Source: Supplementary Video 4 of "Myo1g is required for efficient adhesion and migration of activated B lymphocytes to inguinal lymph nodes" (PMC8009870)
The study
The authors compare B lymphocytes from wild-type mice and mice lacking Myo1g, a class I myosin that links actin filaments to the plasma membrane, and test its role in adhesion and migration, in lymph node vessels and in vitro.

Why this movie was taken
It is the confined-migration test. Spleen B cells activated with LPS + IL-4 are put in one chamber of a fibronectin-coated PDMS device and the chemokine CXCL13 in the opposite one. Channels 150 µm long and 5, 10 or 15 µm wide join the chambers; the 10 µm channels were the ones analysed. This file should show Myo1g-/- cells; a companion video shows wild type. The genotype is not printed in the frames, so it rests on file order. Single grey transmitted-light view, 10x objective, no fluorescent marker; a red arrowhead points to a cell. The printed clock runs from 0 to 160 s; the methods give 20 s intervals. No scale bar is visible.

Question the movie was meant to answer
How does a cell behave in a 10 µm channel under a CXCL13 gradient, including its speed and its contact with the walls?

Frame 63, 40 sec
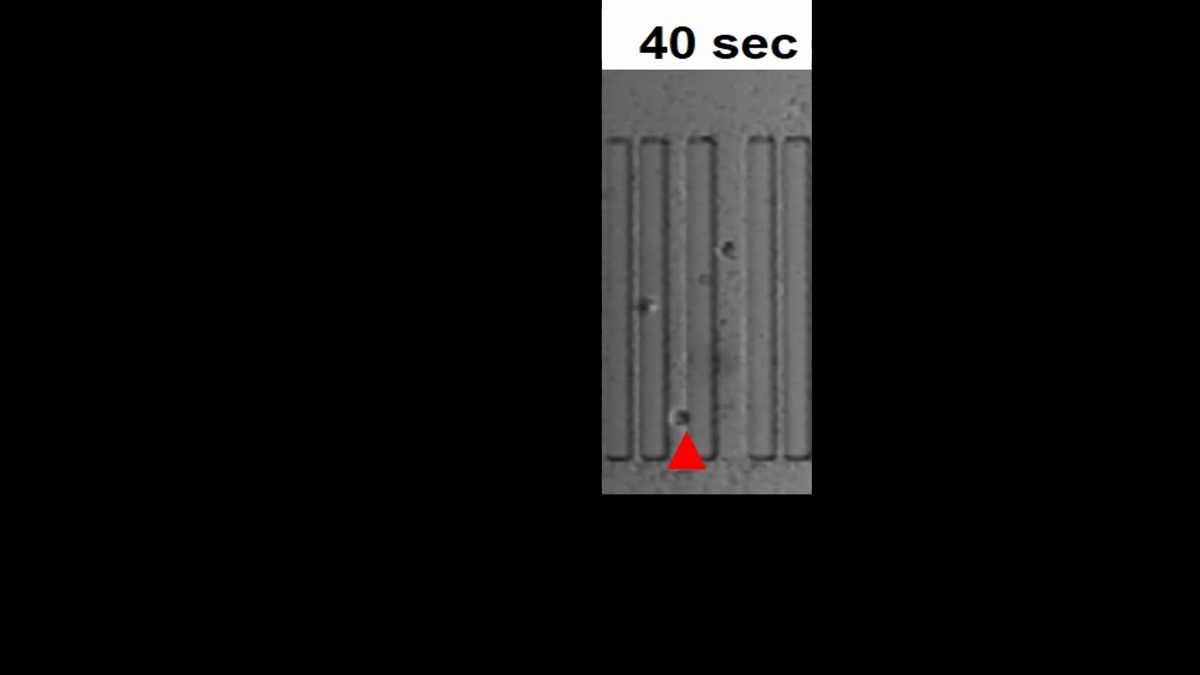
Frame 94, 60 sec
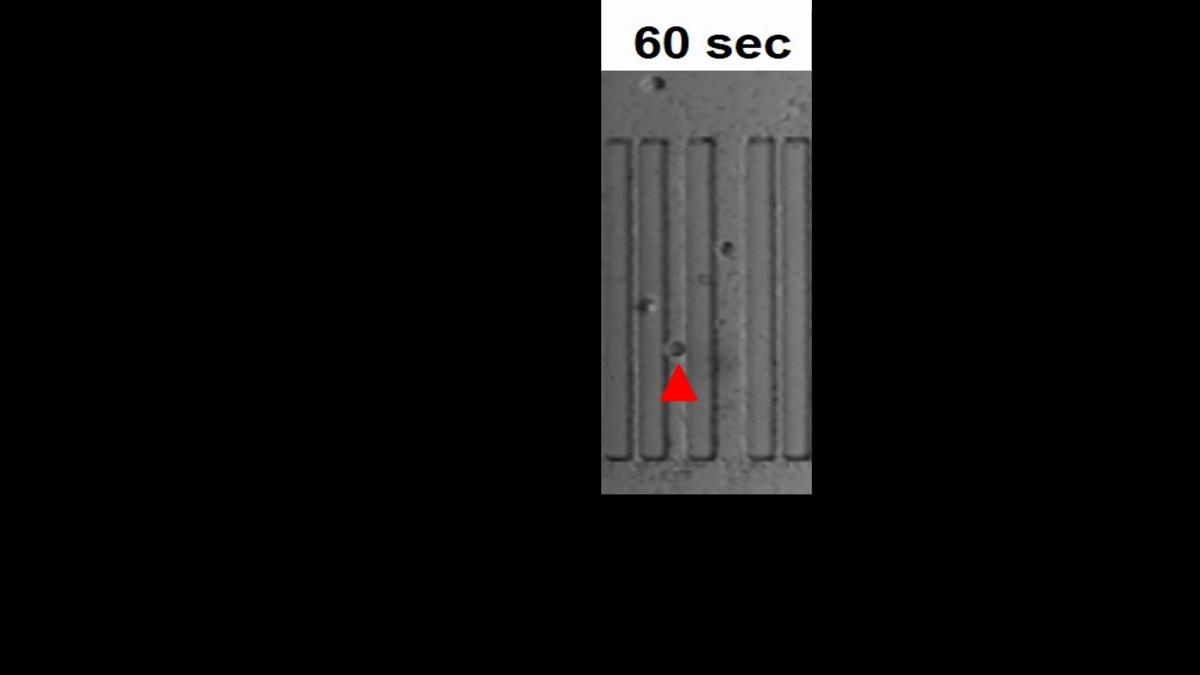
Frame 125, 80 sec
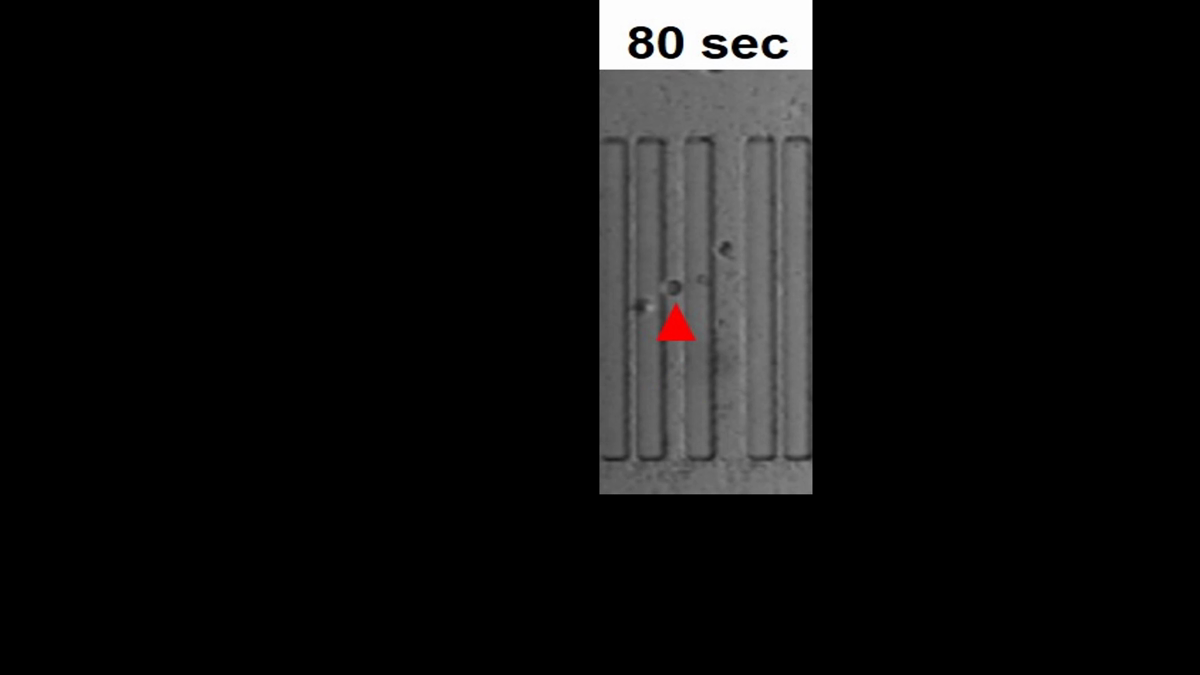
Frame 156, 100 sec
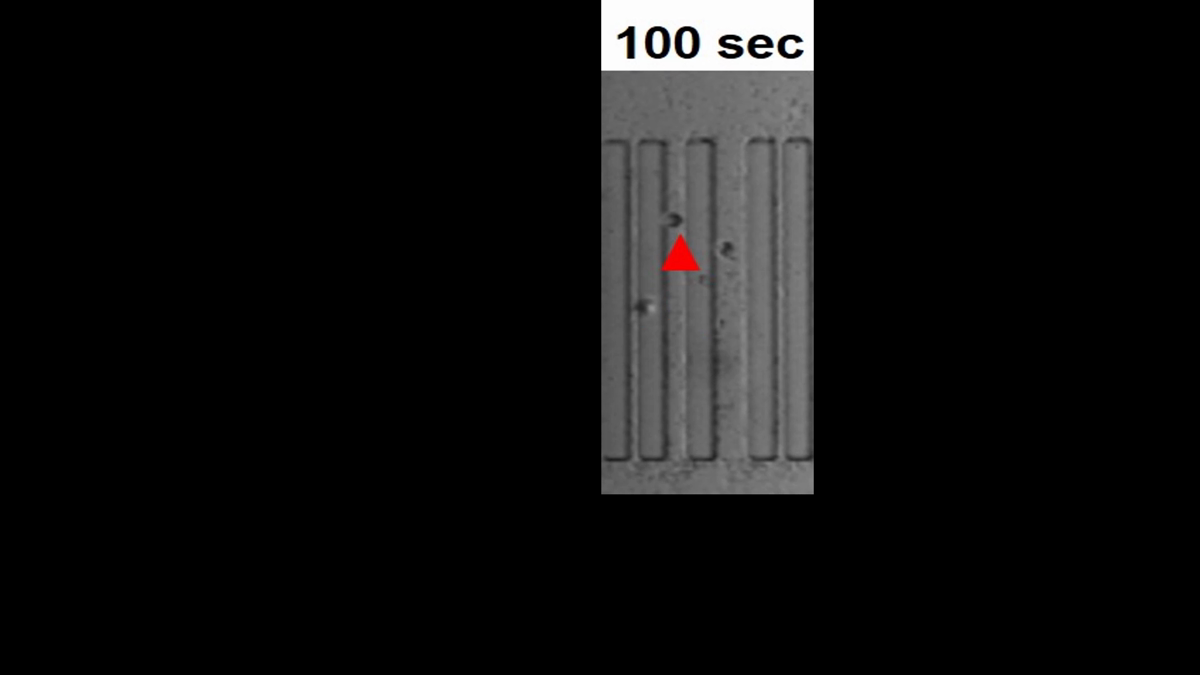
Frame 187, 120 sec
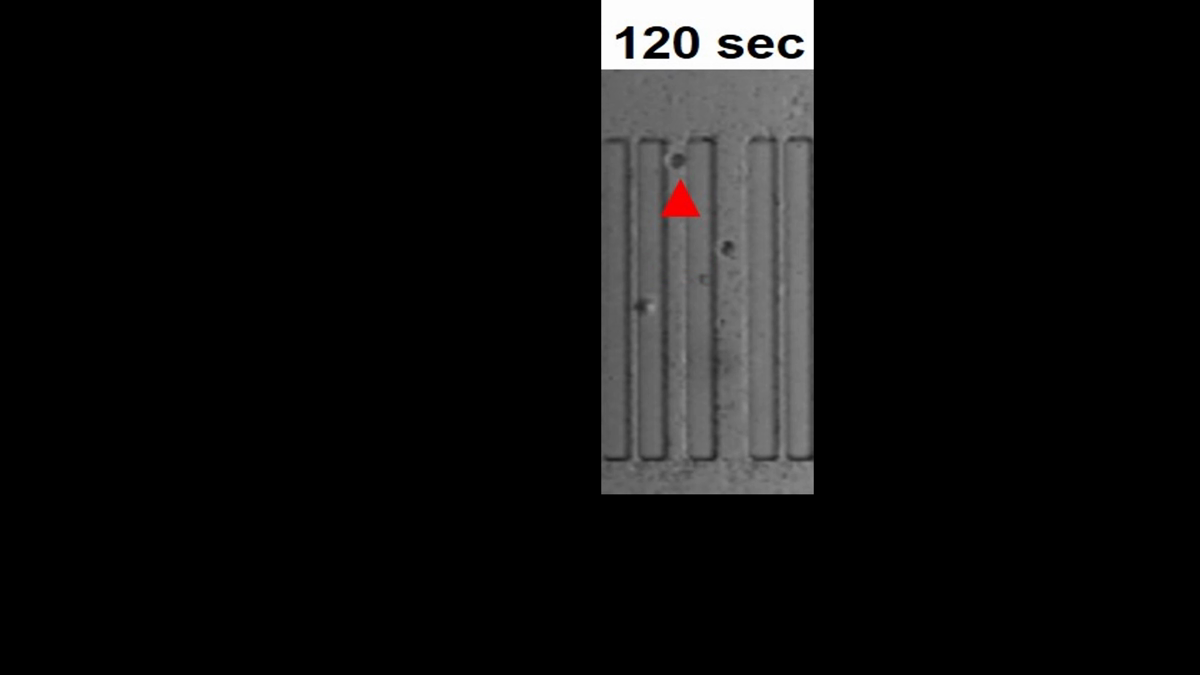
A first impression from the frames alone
Rounded B cell crosses the channel at about 1.4 µm/s with almost no speed variation. Seen: steps of about 22, 32, 29, 32 and 27 µm per 20 s (channel taken as 150 µm), with no pause, reversal, elongation, lamellipodium or uropod resolved. Known: lymphocytes in other assays usually crawl at several to tens of µm/min and polarise. Inference: this is either passive carriage by residual chamber-to-chamber flow or an unusually fast, low-grip cortical-flow mode. The even pace and round shape make carriage at least as likely. The choice decides whether channel speed reports Myo1g function at all.

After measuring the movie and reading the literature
"Migrating" B cells probably drift with the fluid
In a test meant to show immune cells crawling through narrow channels, one B cell lacking Myo1g crosses at a nearly constant 1.5 µm per second, and normal cells in the companion movie move almost as fast and as evenly, so liquid seeping between the chambers probably carries the cells, although no tracer particle was available to prove it.

What decides this question is missing: no inert particle, fixed cell, no-chemokine or reversed-gradient control appears in the movies or in the text I read. The motion is seen; its cause is inferred.

One Myo1g-/- B cell waits at the mouth of a roughly 10 µm channel, enters, and crosses at 1.51 µm/s, its four interior steps varying by 7.5%. Two other mutant cells in neighbouring channels do not move, so this is not stage drift. Each 20 s time point is one still, so short pauses are invisible. The cell looks round, but my shape measurement could not confirm it.

The companion wild-type movie is the useful test. In the 15 µm channel, 3 of 3 wild-type cells move the same way at about 1.2 µm/s with nearly equal steps. Fast, even travel is therefore not peculiar to the mutant. In the same frames the arrowed cell in the 10 µm channel moves at 0.72 µm/s, then stops for about 100 s while its neighbours keep going. The speed ratio between the channels, 1.64, is what pressure-driven flow in such ducts would give (1.62-1.64), though it rests on one 10 µm cell.

The paper's plots point the same way. Mutant speeds reach 7.5 µm/s with CXCL13 and about 8.2 µm/s with CXCL12, many at 150 µm divided by whole 20 s intervals, so some cells crossed within one interval. That is over 400 µm/min, against 7.9 µm/min for B cells in follicles and about 7 µm/min for T cells in microchannels. About 0.05 Pa across the channel suffices for 1.5 µm/s, and the methods describe no pressure balancing. The hazard is known: another group named it and checked for it.

I favour passive carriage at about 75%. Three results pull the other way. The mutant cell moves twice as fast as equal pressure in both chips would allow, so carriage needs a stronger flow in the mutant chip. Several cells are stationary, so they must be stuck. And the paper's genotype difference repeats with two chemokines, which chance differences between chips explain less easily.

The first reader asked whether channel speed reports Myo1g function. It might, as grip against a weak flow, but these movies do not favour that: the wild-type cell moved at the full carried speed before sticking, and two of three mutant cells in channels are stuck. Unequal flow could produce this pair of movies with no Myo1g effect. Beads in the channels, and both genotypes mixed in one chip, would decide it.

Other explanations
(a) Active low-adhesion sliding (cortical flow), ~12%. For: reduced adhesion and rounder shape reported by the authors; the mutant is faster than 15 µm-channel WT cells despite a narrower channel. Against: 91 µm/min here and up to 450 µm/min in Fig. 3c, versus 7.9 µm/min for B cells in follicles and ~7 µm/min for T cells in microchannels; 3 of 3 WT cells in the 15 µm channel move as evenly.
(b) Mixed crawling plus flow, ~8%. The WT 10 µm cell looks broad across the channel and may be partly active. Not excluded at 20 s sampling.
(c) Wrong clock or scale, ~5%. Methods confirm 20 s and 150 µm. A hint for a labelling slip: the WT clock skips 220 s while the channel cell makes one normal-sized step (24.8 µm). It would not bring the mutant to crawling speed.
(d) Stage drift or tracking error: rejected, because 2 of 2 stuck cells do not move.

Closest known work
Nearest: PMC6510777 (opened, passages), T cells in microchannels. Same: it names reservoir pressure differences and the resulting convective flow as a hazard, waited 9 h to equalise and checked for unidirectional convective motion; mean speed ~7 µm/min. Differs: T cells, 4 µm high channels, no convection found. So the artefact class is known; what is left as new is only its probable presence in this Myo1g dataset.
PMC7231302 (opened, passages): Jurkat chemotaxis in chambers built to avoid flow and pressure imbalance. Same concern, other cell and device.
PMC9627044 (opened, passages): CXCR5-driven B cells, 7.9 ± 4.7 µm/min in follicles. Naive cells in vivo, so a loose comparison.
PMC5732150 (opened, passages): same laboratory; Myo1g-/- B cells adhere less and cross endothelium less toward CXCL13; no microchannel passage was returned.
PMC11495937 (listing only): confined cells respond to fluid forces.
The source's ref. 27 on T cells was not found in searches and not read.

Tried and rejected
- Aspect ratio as a test of polarisation: wall edges and shading contaminated it; the result was also no rounder for the mutant than for WT. Not used.
- Chamber cells as flow tracers: they appear and vanish between 20 s stills and cannot be identified reliably. The authors' 160 s arrow assigns one of two chamber cells to the tracked cell, unverified.
- Debris as tracer: static and apparently attached, so no flow is directly seen.
- WT frame 63: the arrowhead misled the pillar-end finder. I corrected the 10 µm cell by hand from neighbouring frames. The 15 µm cell's two steps were pooled uncorrected (22.4, 23.6); corrected they are about 24.2 and 21.8, leaving the mean unchanged and CV about 9%.
- WT 200→240 s step: 0.62 µm/s if the clock is right, 1.24 if 220 s was mislabelled. Left out of the 8 steps, as were the entry step (1.10) and exit step (1.40).
- Fig. 3c and S5b were read by eye, not digitised.
- My first draft said WT cells drag; the duct calculation does not support that, so it was withdrawn.

